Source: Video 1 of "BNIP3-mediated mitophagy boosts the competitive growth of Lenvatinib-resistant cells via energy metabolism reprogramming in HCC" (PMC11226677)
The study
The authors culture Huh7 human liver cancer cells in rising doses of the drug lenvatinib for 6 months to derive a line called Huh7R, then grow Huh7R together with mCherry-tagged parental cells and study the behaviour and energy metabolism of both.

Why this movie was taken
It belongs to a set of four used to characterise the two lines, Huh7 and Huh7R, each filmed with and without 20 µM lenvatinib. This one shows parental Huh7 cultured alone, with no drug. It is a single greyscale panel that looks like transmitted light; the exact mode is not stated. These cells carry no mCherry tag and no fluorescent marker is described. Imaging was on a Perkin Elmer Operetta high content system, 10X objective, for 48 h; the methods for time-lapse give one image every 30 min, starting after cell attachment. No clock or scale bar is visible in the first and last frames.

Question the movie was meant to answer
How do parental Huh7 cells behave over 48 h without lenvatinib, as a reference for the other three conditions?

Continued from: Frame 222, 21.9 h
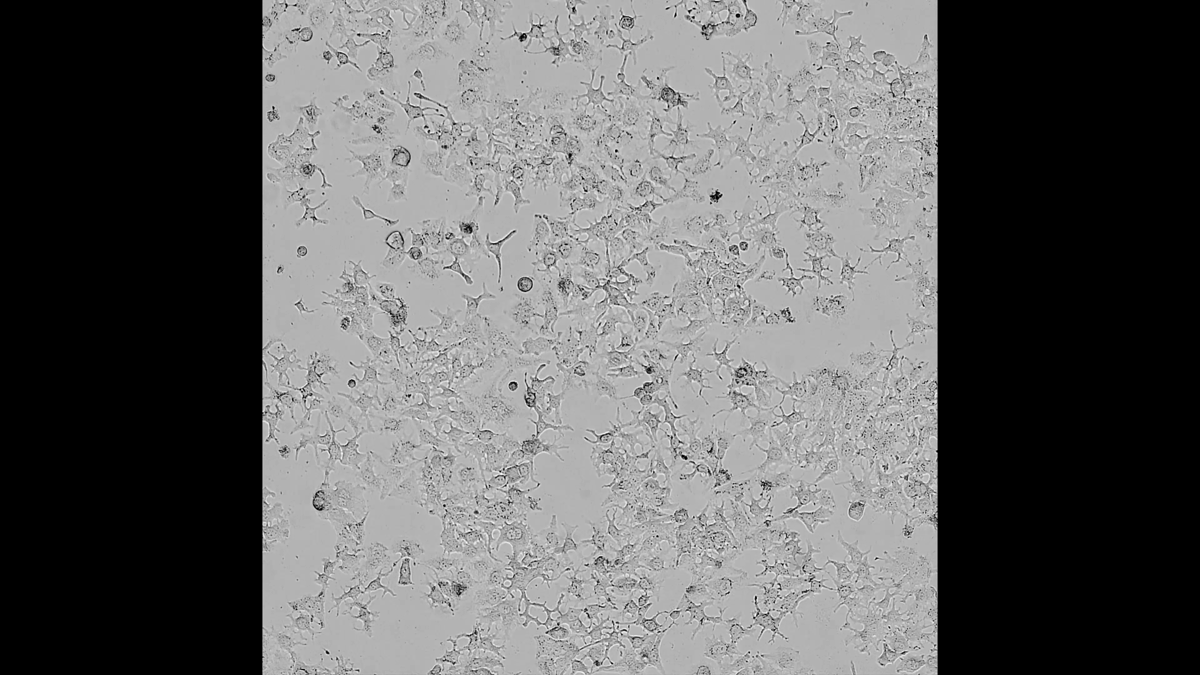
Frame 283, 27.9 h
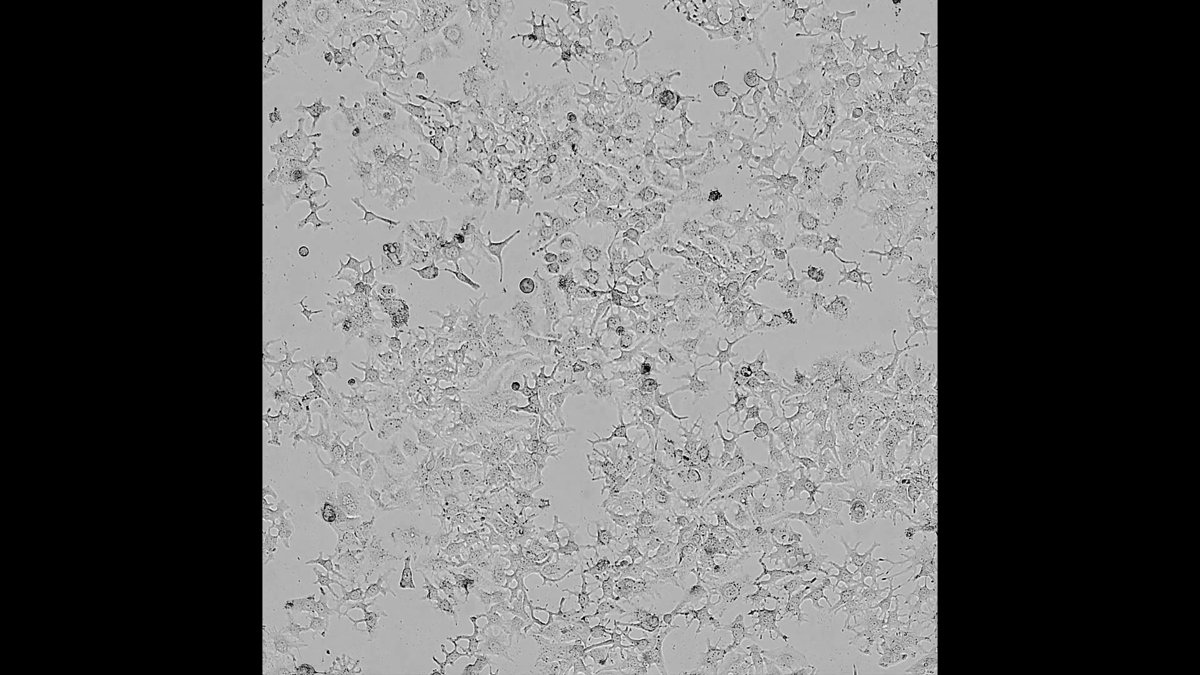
The Huh7 culture is thickening within its existing territory, and change is gradual again, which supports my view that the abrupt step at 21.9 h was missing time. Groups abut more closely, yet the central gap stays open and a three-armed cell beside it barely moves. Probably cell addition and local spreading outpace net migration, with firm adhesions holding many cells in place.

Rounding again has several outcomes. In the central group one cell is a dark sphere at 25.3 h and two small touching cells by 25.8 h, and a second sphere at 27.3 h is a pair by 27.8 h, so division continues. A large thick-rimmed cell left of the upper island instead flattens into a broad, many-armed granular cell by 24.9 h, probably by rebuilding adhesions; recovery or mitotic exit would look alike. Several spheres stand in the upper field by 27.9 h. The newer ones could be entering mitosis, but one has been round since 25.3 h without dividing, longer than the mitoses seen here.

A formerly thick-rimmed, angular cell becomes a cluster of rounded, bubble-like bodies by 27.9 h, suggesting blebbing or death. The smooth sphere below the three-armed cell stays round throughout, so ordinary mitosis is unlikely; arrest, poor attachment or death remain possible.

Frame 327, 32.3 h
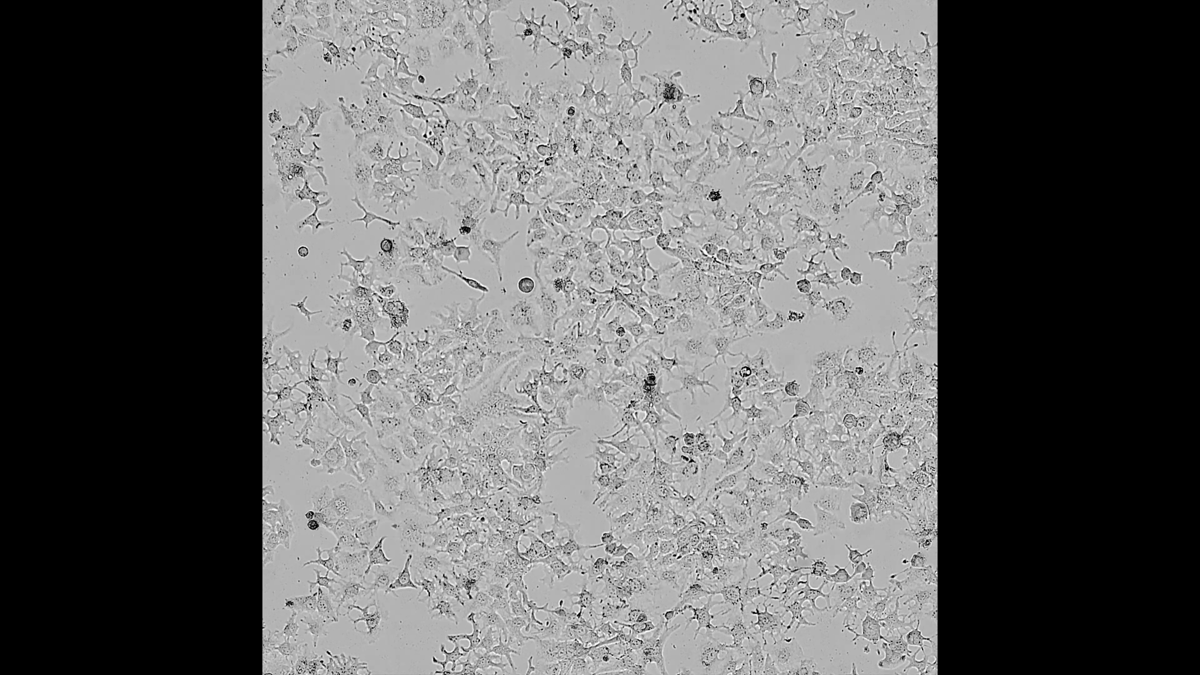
Huh7 cells are still dividing inside their crowded groups, while some neighbours die or stall. Right of the central gap, a disc-shaped cell gives way to two small star-shaped cells by about 29.4 h, most likely daughters. Near the strip below the upper island, another cell is a single sphere at 31.6 h and a touching pair by 32.3 h, matching earlier mitoses.

Other cells lose integrity. Above the central gap, a granular cell beside a dark clump becomes a ragged mass joined to it by 29.4 h, probably blebbing and dying. A large dark cell at lower left becomes two dense bodies by 30.1 h that never spread, favouring death over successful division. The bubble-like cluster noted earlier becomes one compact sphere by about 31 h, so it was not simple, immediate fragmentation. The smooth sphere remains round.

The three-armed cell beside that sphere thins and widens without moving, while stars at lower right draw in, so spreading and contraction remain local. The central gap persists.

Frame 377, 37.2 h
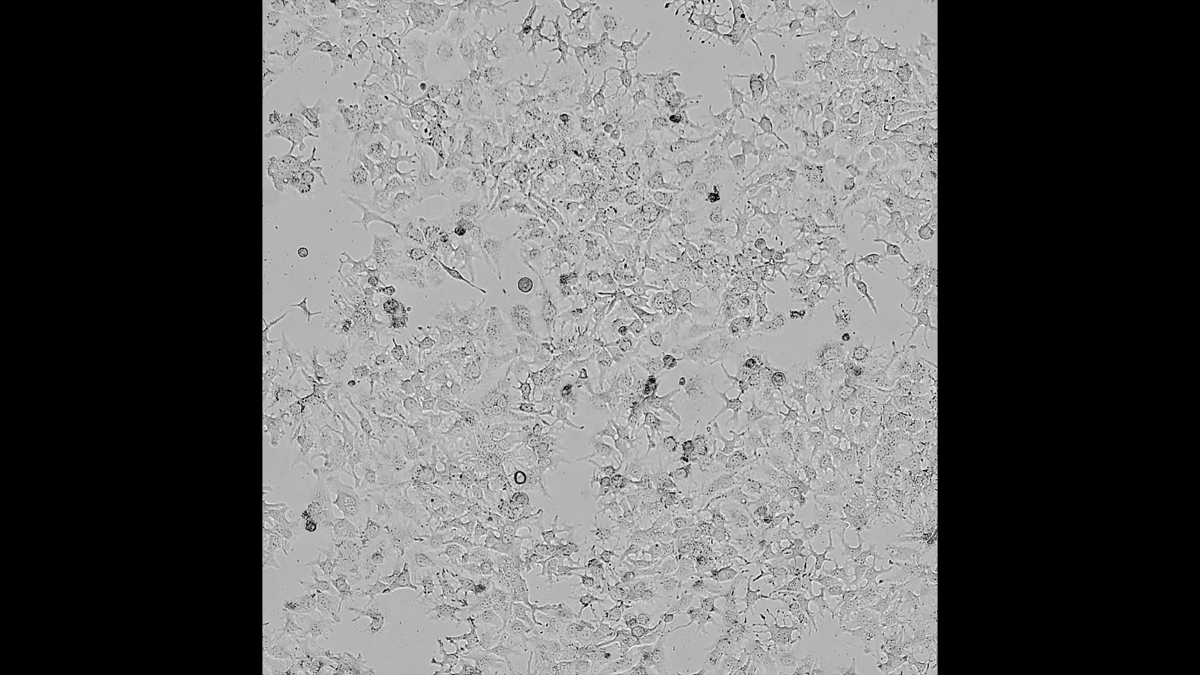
Huh7 cells are consolidating into groups, with reversible spreading inside them. At far left, star-shaped cells beneath a small island draw into it, leaving bare substrate behind; a large round cell seen there by 35.5 h is replaced by several touching round cells by 36.4 h, suggesting division. Probably cadherin contacts and actomyosin tension pull these cells together. Just right of the central gap's upper end, a star flattens into a broad, thin disc by about 34.7 h, then partly retracts by 36.4 h, so contraction can reverse within hours. The gap narrows only modestly.

Some cells lose adhesion or die. A dark sphere left of the three-armed cell becomes a thick-rimmed ring, then vanishes by 37.2 h; a similar ring beside the gap could be the same cell, detached and drifting. Near the right-hand bare strip, a granular cell gives way to speckled remains and a small sphere, probably death. The smooth sphere stays round, further favouring arrest or death.

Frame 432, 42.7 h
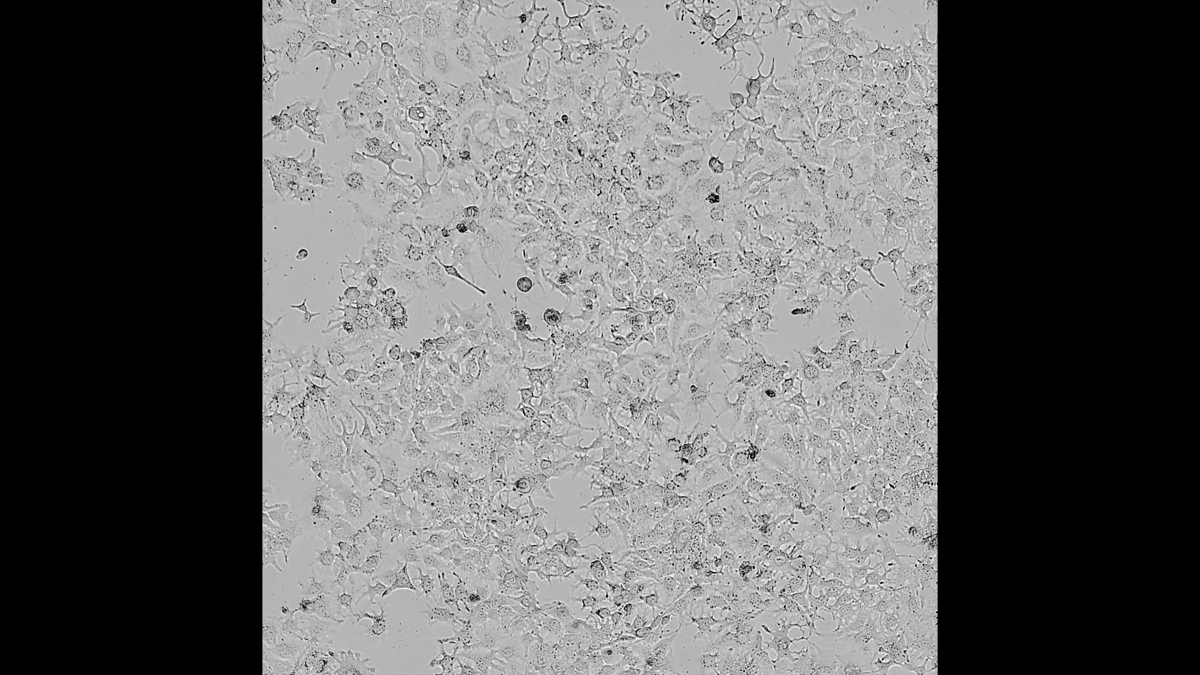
Huh7 cells are closing bare space mainly by spreading in place from its margins. The upper end of the central gap is bridged by thin, spread cells, leaving a smaller opening below, while the tailed spindle cell left of the smooth sphere barely moves. Probably lamellipodia from both sides, plus added cells, do this more than sustained migration.

Rounding remains mixed in outcome. On the lower edge of the right-hand strip, a granular cell curls inward by 40.0 h, is a dark sphere by 40.9 h and is no longer round by 41.8 h. That brevity fits mitosis, though I cannot identify daughters. Below the smooth sphere, two flat granular cells contract by 41.8 h, holding on by thin arms. By 42.7 h one is a ragged cluster, which could be blebbing or a fresh division, and the other a round granular body, either mitotic or dying.

The dark central clump vanishes between 41.8 and 42.7 h, probably as dead remains that finally detached. A dark body lower right is not that clump moved, because both are present at about 41.8 h. The ring beside the gap is also gone by 38.7 h, consistent with a loose cell. The smooth sphere still has not divided.

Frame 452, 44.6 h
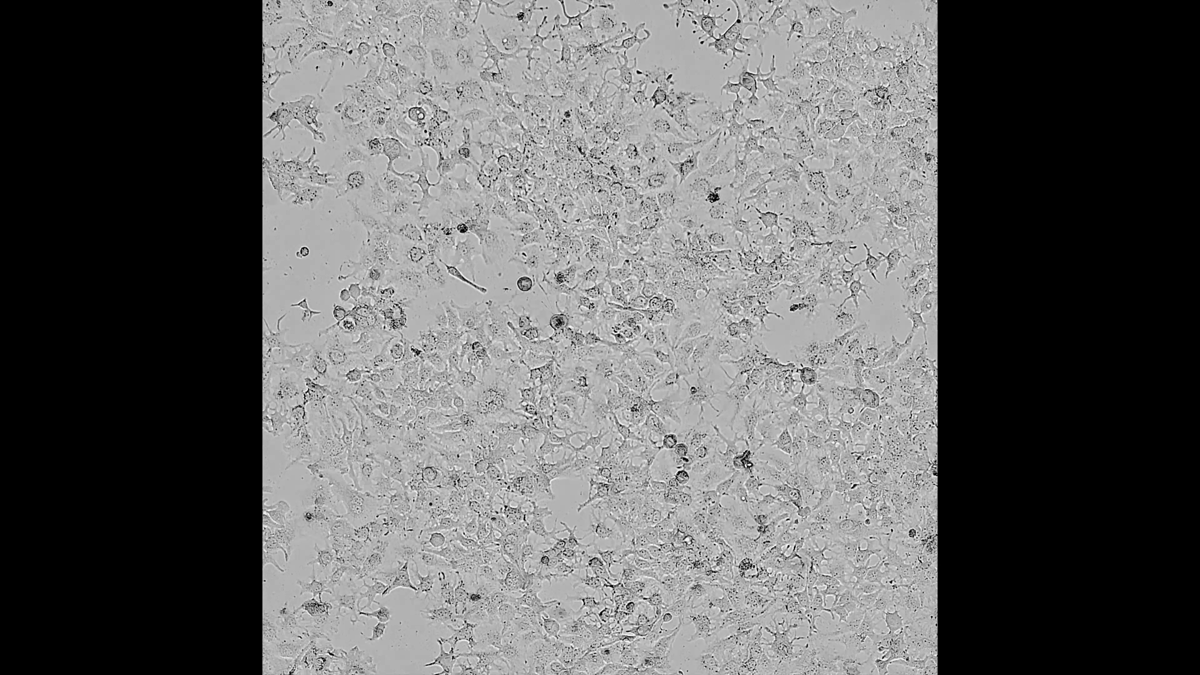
Huh7 cells keep switching between rounded and spread states within a nearly stationary layer. Left of the remaining central opening, a round granular cell flattens by 44.6 h, probably by rebuilding adhesions. On the lower edge of the right-hand strip, a tailed cell at 43.6 h draws into a dark round body by 44.3 h. This could be mitotic entry, but no daughters are visible yet.

Lower right of centre, a ragged clump resolves into several smooth spheres by 44.6 h, while its dark neighbour forms clear lobes. Crowded cells rounding up or blebbing and dying would both fit. Another cell there shows a large clear bubble at 43.6 h that collapses by 44.3 h, so such swelling can be brief.

Below the smooth sphere, the ragged cluster loses its dense, dark texture by about 44.1 h and flattens into paler bodies, which favours recovery or daughters settling after mitosis over blebbing death. The round granular body beside it stays round, longer than most mitoses here, as does the smooth sphere. The dark lower-right body disappears by 43.6 h, as loosely attached remains would.

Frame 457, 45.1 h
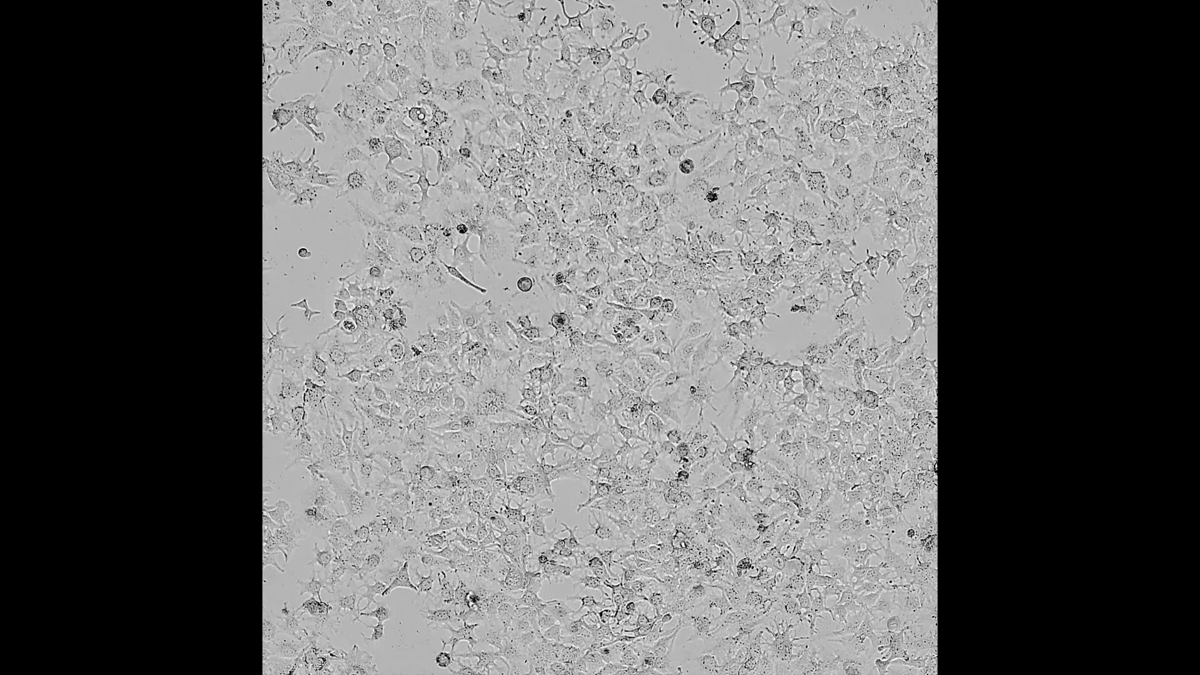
Huh7 cells are still entering rounded states late in the recording, even in this crowded layer. Above centre, an angular, pointed cell contracts into a dark smooth sphere by 45.1 h, and a star at the lower left edge does the same. Both fit mitotic entry, with adhesions released as cortical tension rises, but only daughters would exclude detachment or death. All visible change arrives in one step after 45.0 h, probably one 30-min acquisition, so rounding is fast.

On the lower edge of the right-hand strip, the dark round body gives way to flatter, armed cells. Such brief rounding favours mitosis, although a neighbour already lay beneath it, so two daughters cannot be confirmed.

Lower right of centre, the smooth spheres become less regular, and their lobed neighbour turns ragged and granular. This favours blebbing and death over simple crowding, but reattachment remains possible. The long-lived smooth sphere and the round granular body below it do not change.

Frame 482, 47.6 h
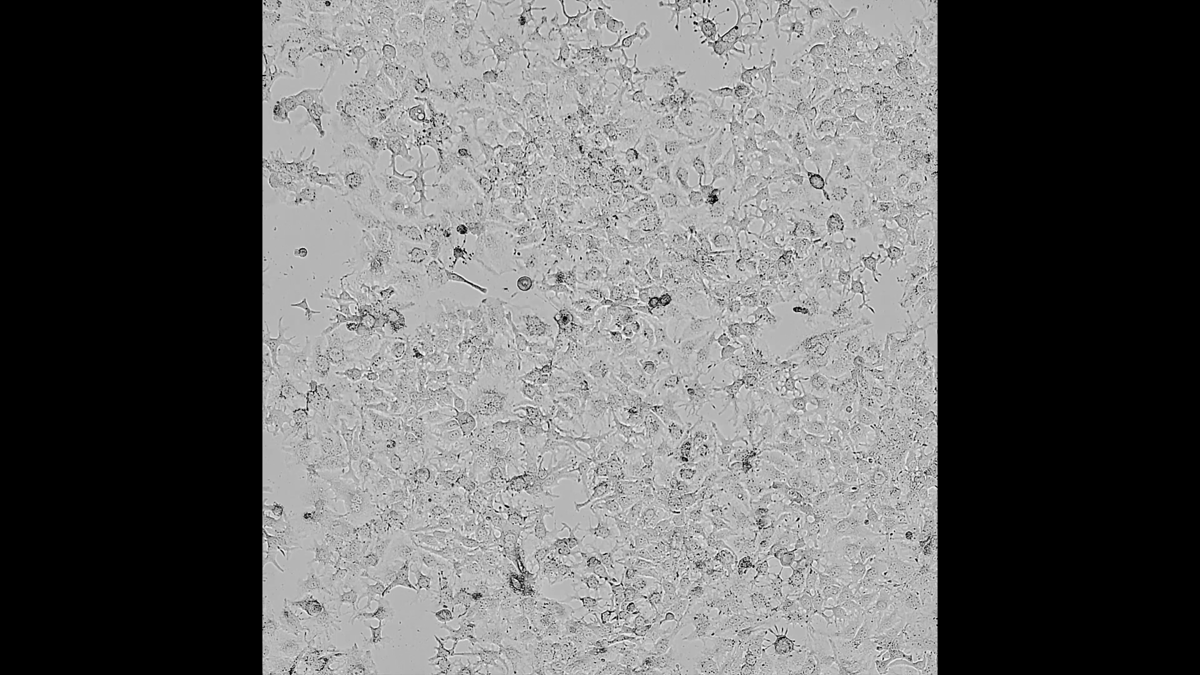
Huh7 cells are still dividing near the end of the recording. The dark sphere above centre is replaced by a close pair by 45.9 h and, by 47.6 h, by two elongated, spread cells, most likely its daughters. This supports my reading of mitotic entry. The sphere at the lower left edge gives way to flatter, armed cells by 47.6 h, so it reattached or divided rather than died. New rounding continues: a many-armed star at lower right is now a dark body ringed by radiating threads, probably retraction fibres left as cortical tension rises, though its fate is unknown.

On the lower edge of the right-hand strip, a broad, thin cell fans out from about 46.3 h, narrowing the bare space by spreading.

Left of the lower opening, cells contract into a dark, folded mass that briefly swells with thick-rimmed bubbles at 46.8 h, suggesting blebbing. The round bodies lower right of centre look paler and granular but stay compact, so death remains unproven. The long-lived smooth sphere is unchanged, so arrest or death still fits.

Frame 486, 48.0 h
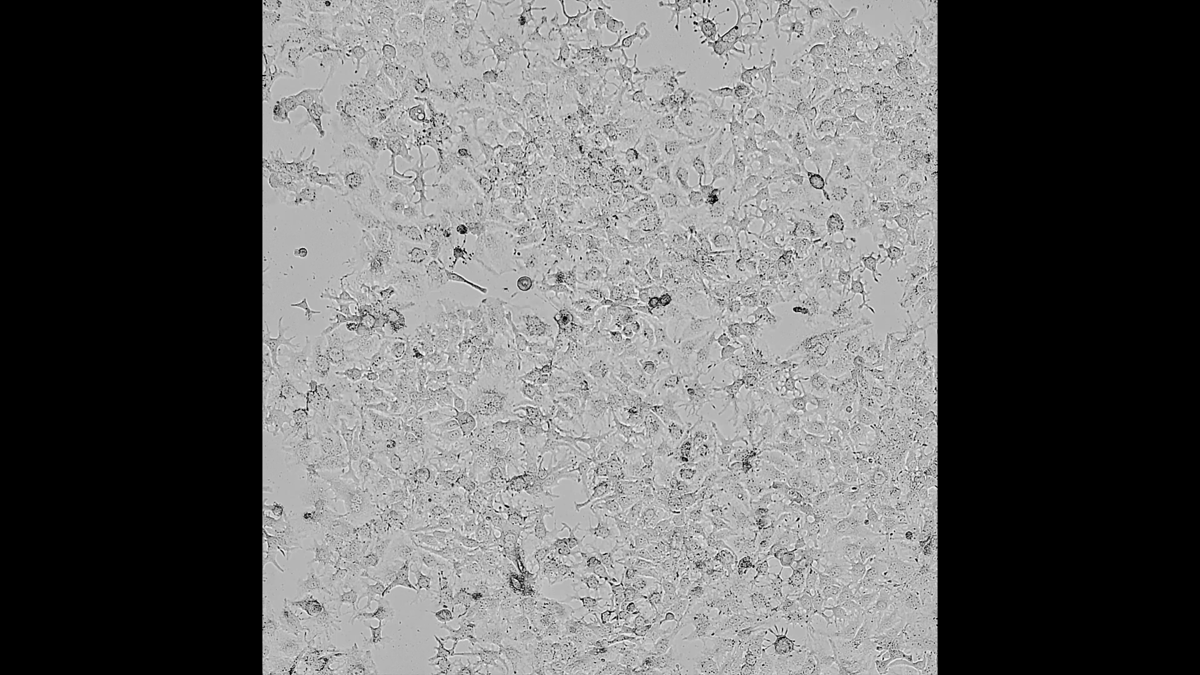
The Huh7 population does not visibly change over this last interval: fine protrusion tips, granules and the threads around the dark body at lower right all stay exactly in place. Living cells in this layer have been reshaping between acquisitions throughout, so the movie is probably holding its final exposure, as it did at the start, and this is not an arrest of the culture.

The open fates therefore stay open. The thread-ringed cell could be entering mitosis or detaching, the compact bodies lower right of centre could be dying or resting, and the long-lived smooth sphere ends undivided, which still fits arrest or death.

As a drug-free reference, the recording ends with parental cells in a crowded but incomplete layer. They divided into its last hours, spread and contracted reversibly, travelled little, and included a minority that probably died. The apparent time gap near 21.9 h means growth rates across it should not be trusted.

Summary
Huh7 cells attach, spread, contract, divide and occasionally die without drug. From 0 to 11 h, a sparse population shifts between broad sheets and spiky stars, probably as lamellipodial growth and actomyosin tension compete while adhesions hold the arm tips. Most cells stay near where they settled. Division is already clear at 3.1–3.6 h, recurs at 6.5 and 9.0 h, and is frequent by 14–21 h: cells round up, become touching pairs and flatten nearby, usually within one to two labelled hours. At 21.9 h the layer abruptly looks much fuller, with covered area jumping from about 67% to 77%. Companion cultures break at the same point, so hours of recording are probably missing from the whole run, and labelled times and durations across it are unreliable. From then until 47.6 h, groups thicken and join as cells are added and margins spread, with little net migration, until about 92% of the field is covered. Bare areas narrow but persist at 48.0 h, while likely divisions continue to 47.6 h. A minority bleb, fragment or detach, although several rounded or swollen cells recover. The first and last intervals are repeated exposures.

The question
The movie answers partly. Without lenvatinib, parental Huh7 cells proliferate, change shape reversibly, travel little and build a crowded, incomplete layer with some spontaneous loss. Comparing 0.0, 21.9 and 48.0 h shows the net expansion; 3.1–3.6, 8.5–9.0, 12.0, 14.6–14.9, 19.7, 20.4–20.9 and 45.1–45.9 h show clear or most likely divisions; 0.6–1.1 and 30.1–32.3 h show probable death. The movie does not give a reliable growth rate, because of the jump at 21.9 h, or a death rate, because rounded cells are ambiguous without nuclear or death markers. Nor can it show lenvatinib sensitivity, resistance or energy metabolism; these need the other conditions and separate assays.

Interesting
Spread cells become stars and spread again, including in crowded groups. This could reflect shifting Rac and Rho activity, or medium and temperature effects. I am confident of the reversibility, not the cause. Rac/Rho biosensors and ROCK inhibition, under steady culture conditions, would test it.

A very large cell rounds by 16.2 h, then flattens as one cell after 18.0 h. It could be a polyploid cell leaving mitosis without dividing, or one recovering from swelling. The shape change is fairly certain; slippage is a guess. H2B imaging with a cyclin B reporter would separate these.

A smooth sphere beside the three-armed cell stays round and undivided from 21.9 to 48.0 h, while a small isolated star at far left persists, apparently as one cell, from 11.0 h. They could be arrested, or the sphere dead; isolation might also limit growth. Confidence is low with so few cells. FUCCI, viability dye and plating at different densities would test this.

